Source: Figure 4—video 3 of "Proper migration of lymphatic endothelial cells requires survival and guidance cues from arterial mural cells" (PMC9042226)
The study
The authors film LECs in the trunk of living, anaesthetised zebrafish embryos and test which neighbouring cells and which signals (chemokine and growth factor) affect their behaviour after they have reached the horizontal myoseptum, the midline region of the trunk.

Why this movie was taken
It is the drug-treated half of a chemokine receptor test. A Tg(fli1a:GFP);Tg(lyve1b:mCherry) embryo was put in 20 µM AMD3100, a Cxcr4 inhibitor, at 51 hours post fertilization; untreated embryos in E3 water were filmed for comparison. fli1a:GFP marks endothelial cells; lyve1b:mCherry marks veins and lymphatics. The frames show magenta and white/grey; the text does not say which display colour is which marker. Single panel, confocal stack images, a zoom-in of a wider trunk view (video 4). The caption gives imaging from 51 hours post fertilization. The printed clock, apparently h:min:s, runs from 00:00:00 to 06:45:00. No scale bar is visible.

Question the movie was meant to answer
How do LECs in the trunk behave over several hours when Cxcr4 is inhibited?

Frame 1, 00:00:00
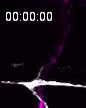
The system is a parachordal lymphatic endothelial cell (LEC), or possibly a short chain of them, in the zebrafish trunk. From other work, LEC precursors sprout from the posterior cardinal vein under Vegfc–Flt4 signalling and gather at the horizontal myoseptum. They then leave dorsally or ventrally along arterial vessels to build the trunk lymphatics, and Cxcl12–Cxcr4 signalling controls that departure (PMC11457512); arteries themselves express cxcl12b (PMC7719186). AMD3100 blocks Cxcr4, so the test is whether LECs already at the myoseptum still extend, keep their position and choose a path.

The LEC is strongly elongated along the myoseptum, with its thickest part, probably the cell body, where it crosses a dorsoventral vessel. In the wider view of this embryo the cardinal vein shares the LEC's lyve1b signal, while the dorsal aorta and this vessel carry fli1a alone, so it is most likely an arterial intersegmental vessel. A thin lyve1b-positive process runs ventrally toward a strand that reaches the vein, perhaps a remnant of the LEC's route. A short, fine protrusion points dorsally beside the vessel. This is not a pre-drug baseline: the clip's zero falls 7 hours into the wider movie, about 58 hours post fertilization. Through those hours the cell stayed at the crossing without a lasting dorsal process, so departure is only now being attempted.

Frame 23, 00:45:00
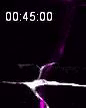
The LEC is actively extending its dorsal process toward the presumed intersegmental vessel, so Cxcr4 blockade has not stopped protrusion. The fine protrusion seen at the start thickens by 15 minutes. By 30 minutes it has bent toward the vessel and sprouted a fine side branch at the bend, and by 45 minutes its tip has advanced farther, overlapping the vessel's signal. This stepwise growth probably reflects actin-driven extension, with the side branch testing a second direction before one is stabilised.

The thick cell body has not followed: it stays at the vessel crossing, still joined to its long myoseptal arm and ventral process. This is therefore exploration rather than migration so far. Slow drug entry is an unlikely explanation, because the embryo has already spent about 7 hours under treatment. Vegfc–Flt4 signalling or contact with the vessel could sustain protrusion without Cxcr4, or the block may be incomplete. Overlap in a confocal stack image does not prove contact.

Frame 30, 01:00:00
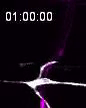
The LEC is committing to one dorsal process: by 1 hour the side branch at the bend has gone, while the process overlying the presumed intersegmental vessel has become thicker and more continuous. Its tip has advanced only slightly, so this interval is more consolidation than outgrowth. Most likely the untethered branch collapsed as its actin disassembled, while adhesion or growth-factor signalling along the vessel side stabilised the other and let cytoplasm flow in. If so, the cell can still choose between directions in AMD3100, at least this early.

The cell is also redistributing its volume. The myoseptal arm narrows just beside the cell body, and the ventral process thins at its root, leaving a small bead of cytoplasm below. This could be cytoplasm drawn toward the body and dorsal process, or early weakening of the older attachments. The body itself still sits at the vessel crossing, so no migration is visible yet.

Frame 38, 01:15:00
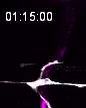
The LEC is loosening its ventral link while its dorsal process keeps exploring. Where the ventral process was thinned and beaded at 1 hour, only a faint bridge now joins a short, tapering stub on the cell body to the strand below. This favours weakening of the old connection over simple redistribution of volume. The bead has gone, so its cytoplasm probably drained along the strand. The link may be breaking by retraction, or two cells may be separating, but a filament too thin or dim to detect could still join them.

The dorsal process has thickened toward its tip, which now bears a small dorsal bump and a fine, filopodium-like extension. Its stalk is thinner and dimmer, so cytoplasm is probably moving outward faster than the cell body supplies it. Consolidation is therefore less secure than I suggested. The body remains at the vessel crossing: under AMD3100 the cell still probes and remodels, but it has not migrated.

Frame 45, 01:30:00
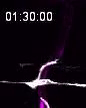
The LEC's ventral connection has dropped out of view. The faint bridge seen at 1:15 has faded into the background, the stub has been drawn into the cell body, and the strand below ends in a small rounded tip that has pulled back ventrally. Both sides withdrawing suggests that a tensioned link gave way or a junction came apart, but a filament below detection could remain, so lasting detachment is not shown. The strand keeps its strong lyve1b signal, and in the wider view it runs beside the vessel to the cardinal vein. It therefore more likely belongs to a second vein-derived endothelial cell than to a severed process.

The dorsal stalk has refilled into a thicker, continuous process, so the thinning at 1:15 was a passing supply lag rather than failing consolidation. Its tip made no clear net advance: the lateral filopodium-like extension has gone, and a short one now points dorsally along the presumed vessel. The myoseptal arm has thinned beside the body, perhaps because cytoplasm is being redistributed. With Cxcr4 inhibited, the LEC still re-aims its protrusions, but its body stays at the vessel crossing.

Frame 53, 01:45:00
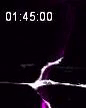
The LEC is building on its newest dorsal protrusion: the short extension that pointed along the presumed vessel at 1:30 has filled out into a tapered tip, and the stalk behind it has thickened. Allowing for a small shift of the whole field, the tip has advanced modestly toward the vessel. A fine actin-based probe that finds adhesion and is then filled by cytoplasm would explain this. With AMD3100 present, the cell can thus still turn a probe into a stable process, although incomplete block remains possible.

Ventrally, a faint, beaded thread again spans the gap, and the lower strand's rounded tip has become pointed toward the cell body. A filament probably persisted below detection, or both sides re-extended and met again. The myoseptal arm has also regained thickness on the side nearer the dorsal tip, suggesting reversible cytoplasmic flow. The cell body has not left the crossing.

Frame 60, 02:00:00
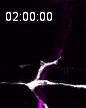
The LEC is reopening its choice of direction: its dorsal process has put out a small fork of fine, filopodium-like protrusions at the bend, pointing away from the presumed intersegmental vessel. The side branch that collapsed by 1 hour arose near this bend, so the site is probably still competent for local actin-driven branching. Meanwhile the leading tip has thinned to a faint filament beyond a blunt, forked end, without clear net advance once the field's shift is allowed for. The probe I called stable at 1:45 was therefore only temporarily filled; its cytoplasm has probably drained back while a fine filament stays out. In the untreated companion movie the LEC climbing an arterial intersegmental vessel shows no comparable fork at its bend. Weakened Cxcl12–Cxcr4 guidance could therefore favour such off-vessel probing, though one cell of each kind cannot exclude ordinary variation.

Ventrally, the thread is now straighter and more continuous, supporting a persisting or renewed link, although the lower strand has thinned toward it. The cell body remains at the crossing, so the LEC is still exploring rather than migrating.

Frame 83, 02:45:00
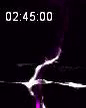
The LEC has settled again on the route along the presumed intersegmental vessel. The off-vessel fork shrank to one filament by 2:15 and was nearly gone by 2:30, while the thin leading filament filled into a solid process. By 2:45 its tip had turned dorsally and advanced along the vessel. The reopened choice I described at 2:00 was therefore brief, although fine new side protrusions show the shaft still probes. Adhesion to the vessel, or Vegfc–Flt4 signalling, could support this despite AMD3100; incomplete Cxcr4 block is also possible.

The ventral link first thickened, then parted between 2:30 and 2:45. The cell body keeps a blunt stub, while the lower strand's fine tip now points dorsally on the other side of the vessel, favouring two separate cells, though a hidden thread may persist. The myoseptal arm has also thinned almost to a break beside the body and swollen farther along, suggesting cytoplasmic flow or a second LEC drawing away. The body stays at the crossing.

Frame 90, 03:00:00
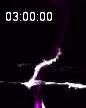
The LEC is drawing its volume out of older attachments and into the base of its dorsal process. The ventral stub has been pulled almost completely into the cell body, leaving a small point, and the lower strand's tip has withdrawn ventrally. This supports the separation seen at 2:45. The proximal dorsal stalk is now thicker and smoother, probably filled partly by that retrieved cytoplasm. The distal end has not advanced: it has thinned into beads along the presumed vessel and the side protrusions have shrunk, so the tip is stalling or beginning to retract.

Along the myoseptum, the near-break of 2:45 has refilled, and the weakest point now lies next to the cell body, at the vessel crossing. The earlier gap was therefore not a fixed cell boundary; cytoplasm may be shifting within one arm, or a second LEC may be parting there. The swollen region farther along has put out short ventral protrusions, so probing continues in AMD3100 at more than one site. The opposite arm has faded to fragments, but the body remains at the crossing.

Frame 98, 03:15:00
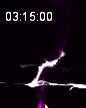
The LEC is moving cytoplasm outward within its dorsal process without extending it farther. The proximal stalk that filled by 3:00 has slimmed, while the segment beyond the bend has swollen and roughened with tiny spikes, as if the retrieved volume were passing along the shaft. Allowing for the field's shift, the faint beaded end has been lost and the tip sits slightly farther back, as a small bulb on the presumed vessel joined by a thin neck. This fits a small withdrawal that stopped at an adherent bulb, rather than collapse of the process.

Below, the body has absorbed the last of the ventral stub, and the lower strand has withdrawn a little more, strengthening the case for separate cells. On the myoseptum, only faint strands cross the vessel beside the body, so that link remains weak. Farther along, one ventral protrusion has lengthened as its neighbour vanished, probably selection among probes. In AMD3100, protrusion continues, but the body still has not left the crossing.

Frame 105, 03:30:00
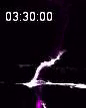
The LEC's dorsal tip has swung sideways rather than advanced. The thin neck behind the bulb has filled into a continuous shaft, and the bulb has given way to a faint, tapered tip. Allowing for the field's shift, that tip is no farther dorsal than at 3:15; it slants past the presumed intersegmental vessel instead of following it. The swelling beyond the bend has smoothed and spread outward as the proximal stalk thickened. The bulb probably anchored the process while cytoplasm refilled the shaft, and actin assembly resumed in a new direction.

Elsewhere, the body has re-extended a fine point along its faded myoseptal side. On the other side the arm has thickened but is still joined across the vessel only by faint strands, and its ventral probe has shrunk to a nub. The lower strand has pushed a small forked tip back dorsally, so its withdrawal was not final. In AMD3100 these cells keep cycling between extension and retraction, while the body stays at the crossing.

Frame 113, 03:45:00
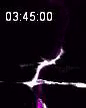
The LEC has re-aimed its dorsal tip while lengthening the process only a little. The faint tip that slanted past the presumed intersegmental vessel at 3:30 is gone, and a brighter, compact tip now turns dorsally along it. Probably the off-line filament collapsed while one better aligned with the vessel was stabilised and filled, so the cell can still steer in AMD3100, perhaps through adhesion or Vegfc–Flt4 signalling, or because the block is incomplete.

At the bend, two spikes have sprouted away from the vessel, with a short spur on the opposite side. This is the third round of branching near here, which supports a persistently competent site. The body has put out a faint ventral point again as the proximal stalk slims. Beyond the vessel, the myoseptal arm has become uneven, its weakest stretch now lying farther along, and its ventral nub has gone. The body remains at the crossing.

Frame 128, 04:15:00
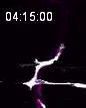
The LEC is advancing its dorsal tip a little and growing a competing branch at the bend. By 4:00 the tip was a compact bulb on a thin neck. By 4:15 the neck had partly refilled and the bulb had opened into a faint, forked end slightly farther along the presumed intersegmental vessel, probably actin-driven probing from an adherent tip.

At the bend, the two spikes and the opposite spur were reduced to one faint extension by 4:00, which then became a short, dorsally pointing branch with a knobbed tip. One probe was probably stabilised and filled while the proximal stalk slimmed. AMD3100 has therefore not stopped branching, though whether it favours this off-vessel direction cannot be judged here.

The weak stretch in the myoseptal arm has refilled, suggesting reversible cytoplasmic flow. Below, the lower strand has sent a thin tip dorsally as the LEC's ventral point sharpens, but a gap remains. The body is still at the crossing.

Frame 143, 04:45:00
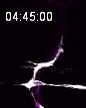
The LEC is pushing its dorsal route farther with a fine lead filament, while the competing branch at the bend loses ground. By 4:30 the distal shaft had thinned and dimmed as the segment beyond the bend swelled, so cytoplasm probably drained back from the tip. By 4:45 the shaft had partly refilled to a small bulb, and a faint filament reached clearly farther dorsally along the presumed intersegmental vessel. As before, actin-driven probing seems to run ahead of bulk cytoplasm, so this advance may not last.

The bend's branch first lengthened on a thin neck, then faded to a filament pointing away from the vessel, so I was too quick at 4:15 to call it stabilised.

Ventrally, a beaded thread again spans the gap, through renewed contact or a hidden filament refilling. The body's myoseptal point has lengthened, and across the vessel the arm's thick part has spread toward the crossing. In AMD3100 the LEC still extends and tests links, but the body stays there.

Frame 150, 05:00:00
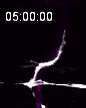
The LEC is turning its dorsal lead filament into a more substantial process, so the advance I thought might not last at 4:45 has held. The filament is brighter and more continuous, with a small knot partway along. Its tip has moved modestly farther dorsally along the presumed intersegmental vessel, beyond the field's shift. The bulb behind it has shrunk and the shaft has smoothed, so the bulb's cytoplasm probably flowed into the filament. The proximal stalk has thickened as the cell body slimmed, consistent with supply from behind. Off-vessel filaments at the bend have faded further, favouring the vessel route.

Ventrally, the beaded thread has parted again: a short, thin remnant hangs from the body and the lower strand ends bluntly across a gap, suggesting that the link was weak. Along the myoseptum, the arm's thick part has drawn back from the crossing. In AMD3100, the dorsal process still extends, while the body stays put.

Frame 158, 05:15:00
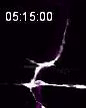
The LEC is extending its dorsal process quickly along the presumed intersegmental vessel. The lead filament's tip has moved well beyond its 5:00 position, a larger step than in the previous interval, while the small knot on it has stayed nearly in place. New length was therefore added mainly beyond the knot, probably by actin-driven growth at the tip, with the knot perhaps marking an adhesion. Bulk cytoplasm has not kept pace: the bulb has gone and the shaft behind the filament is thinner and dimmer.

Nearer the bend, the process has put out a short new spur, and one off-vessel filament has brightened and lengthened. My 5:00 view that these side probes were losing out was premature.

A fine, beaded thread again spans the ventral gap, so either contact was remade or a filament persisted undetected. The strands crossing the vessel along the myoseptum have thickened too. Under AMD3100, dorsal extension continues, but the body remains at the crossing.

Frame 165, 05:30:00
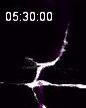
The LEC has paused its dorsal advance and is consolidating the stretch behind the tip. The lead filament is fainter at its end and slightly shorter, so part of the 5:15 gain was provisional. The knot has stayed put along the presumed intersegmental vessel, brightened and grown a tiny spike, and a second spiked knot has formed just behind it. Cytoplasm is probably arriving in packets and collecting at adhesive sites where actin can also start side probes. The root of the proximal stalk has thickened, consistent with supply from the body.

The new spur has gone, while the off-vessel filament at the bend has lengthened slightly but thinned.

Ventrally, the thread has thickened near the body but fades before the lower strand, so that link is again uncertain. Across the vessel, the myoseptal connection has filled further, joining body and arm more broadly. In AMD3100 the body is still anchored at the crossing.

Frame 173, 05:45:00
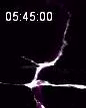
The LEC has resumed its dorsal advance, so the 5:30 pause was brief. The lead filament now reaches well past its 5:15–5:30 extent along the presumed intersegmental vessel, ending in a faint, slightly hooked tip. The first knot has stayed in place but dimmed, while the filament beyond it has become more even. Its cytoplasm probably moved outward as actin extended the tip. The second knot has gone and a swelling lies closer to the bend, so it was more likely mobile cytoplasm than the adhesive site I proposed.

At the bend, the off-vessel filament has also lengthened and become beaded, so probing remains two-sided.

Ventrally, the thread has parted near the body, leaving a short stub there, while a kinked, slack-looking strand remains attached below; release of tension could explain this. The body's faded myoseptal side now has a finer, more continuous thread, and its connection across the vessel has thinned into strands around a gap. In AMD3100, dorsal extension persists without body movement.

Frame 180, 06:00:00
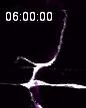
The LEC's dorsal tip is nearing the end of its vessel route. It has gained only a little once the field's shift is allowed for, and now lies nearly nine-tenths of the way from the myoseptum to the dorsal longitudinal anastomotic vessel. The lead filament has become more even from shaft to tip, and its end has flattened into a tiny crossbar, probably actin probing in two directions. In the untreated companion, the LEC also branched along the body axis when it reached about this level, so the crossbar may be a response to local dorsal cues. The knot that held its place from 5:00 to 5:45 has dispersed, so if it marked an adhesion, that adhesion was temporary; a lingering packet of cytoplasm now spreading outward would fit as well.

The off-vessel filament at the bend has filled from beads into a smooth process, with a faint tip curling ventrally. Cytoplasm is thus supplying both branches in AMD3100.

Ventrally, a beaded thread again spans from body to lower strand, so the 5:45 parting was not lasting, or a hidden filament persisted. Across the vessel, the myoseptal connection has refilled around a smaller gap. The body remains at the crossing.

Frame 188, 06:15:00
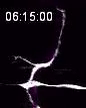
The LEC is choosing between the two directions its dorsal tip was testing at 6:00. One arm of the small crossbar has lengthened into a brighter filament that angles dorsally and to the same side as the off-vessel branch, while the other arm has gone. Probably actin growth persisted on one side as the opposite probe collapsed. In the wider view the shaft still lies along the intersegmental vessel and the turn comes just ventral to the dorsal longitudinal vessel. The untreated LEC also turned along the axis near this level, so this is more likely a change of path at the dorsal end than loss of the vessel. The process has thickened just behind the turn but thinned midway, with small swellings nearer the bend, so cytoplasm again seems to travel in packets.

The off-vessel branch has thinned and its tip has forked without clear net advance, so the filling I described at 6:00 was partly temporary.

At the crossing, the gap in the myoseptal connection has almost closed, and the ventral thread is more continuous, so both links are strengthening for now. In AMD3100, the LEC still steers its protrusions, but beyond the field's shift the body has not moved.

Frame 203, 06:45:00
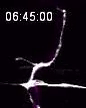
The LEC is pausing at both dorsal tips and pulling back some of its probes. The angled filament at the vessel-directed tip fades as a bright knob forms at its base, without net advance, so the choice I described at 6:15 was not a commitment. The shaft behind breaks into beads and narrows beyond the bend, probably as cytoplasm collects in packets. The off-vessel branch replaces its fork with a single curled tip by 6:30, then shortens to a small bulb on a faint stalk, consistent with retraction.

The links I thought were strengthening have loosened: the ventral thread breaks and its upper stub shrinks into the body, while a gap reopens in the myoseptal connection, even as the arm thickens toward it.

Over 6 h 45 min in AMD3100, this LEC has built a long dorsal process nearly to the dorsal vessel, yet its body has not left the crossing. In the untreated companion, the LEC's tip went from its bend to the top of the vessel in just over 2 hours, sent thick lyve1b-positive cytoplasm to that end and then spread along the axis, with no myoseptal arms left. Cxcr4 inhibition thus fits delayed departure better than blocked protrusion, though one embryo of each kind cannot prove the cause.

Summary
A parachordal LEC, or short chain of them, lies along the horizontal myoseptum where it crosses a fli1a-only, most likely arterial, intersegmental vessel. The clip begins about 7 hours into imaging under AMD3100, near 58 hours post fertilization, after hours without a lasting dorsal process. From other work, Vegfc–Flt4 signalling drives LEC growth and Cxcl12–Cxcr4 helps LECs leave the myoseptum (PMC11457512).

A short dorsal probe at 0:00 became a bent process overlapping the vessel by 0:45. From 1:00 to 4:30 its tip gained only about a fifth of the distance from myoseptum to dorsal longitudinal vessel, with side branches repeatedly forming and collapsing at the bend. A fine lead filament then covered about two-fifths of that distance by 6:00, despite a brief retreat at 5:30. Near the dorsal end of the vessel the tip probed along the axis and stalled by 6:45. An off-vessel branch persisted but shortened at the end. Actin-driven probing followed by cytoplasmic filling probably explains these steps.

Ventrally, the link to a strand rising from the cardinal vein repeatedly parted and reappeared, while the myoseptal connection thinned and refilled. The thick part, probably the cell body, stayed at the crossing throughout.

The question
Under AMD3100 this LEC keeps extending, branching and retracting, and builds a long dorsal process, but its body does not leave the myoseptum (0:00, 1:45, 3:30, 5:15, 6:45). The main process follows the vessel, while off-vessel branches recur at the bend (2:00, 3:45, 5:15, 6:45).

The untreated LEC differs. Lyve1b-positive strands beside its vessel had cleared from the myoseptum by about 3:30 of imaging, and its clip starts 4 hours into imaging. Its tip climbed from the bend to the top of the vessel between about 2:15 and 4:30 of that clip, without comparable off-vessel branches. Thick lyve1b-positive cytoplasm then reached the dorsal end before the tip spread along the axis. The treated cell took about 5 hours over a similar stretch, starting later.

This supports delayed and incomplete departure under Cxcr4 inhibition, with protrusion preserved if the block is effective. It is not a complete stop: in the same treated embryo, lyve1b-positive cells reach the dorsal level along other intersegmental vessels. These are single example embryos, and AMD3100 reaches every tissue. Arteries also use Cxcl12b–Cxcr4 to recruit mural cells (PMC7719186), so the effect could be indirect.

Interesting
1. Side branches repeatedly arise near one bend (0:30, 2:00, 3:45 and later), and the untreated cell shows none like them at its bend. This could be weaker guidance, a lasting site of actin or adhesion regulation, or a tissue boundary. The recurrence is clear, the cause is a guess. Comparing branch counts and Lifeact in many LECs with and without AMD3100 would test it.

2. The ventral link parts and reappears several times. It may be a persistent thin tether or repeated contact between two cells. I am confident the signal changes, but unsure which explanation holds. Mosaic membrane and nuclear labels, a VE-cadherin reporter and laser cutting would distinguish them.

3. The slow stage comes before the final run. From 4:30 to 6:00 the tip climbs at about a quarter of the myoseptum-to-dorsal distance per hour, close to the untreated tip and roughly four times its own pace from 1:00 to 4:30. Cxcr4 might therefore matter more for leaving the myoseptum than for moving along the artery, which Vegfc or adhesion could sustain; drug decay is another explanation. The rates are measured in one cell of each kind and the interpretation is a guess. Renewing the drug, and following nuclei in cxcr4 mutants, would test it.

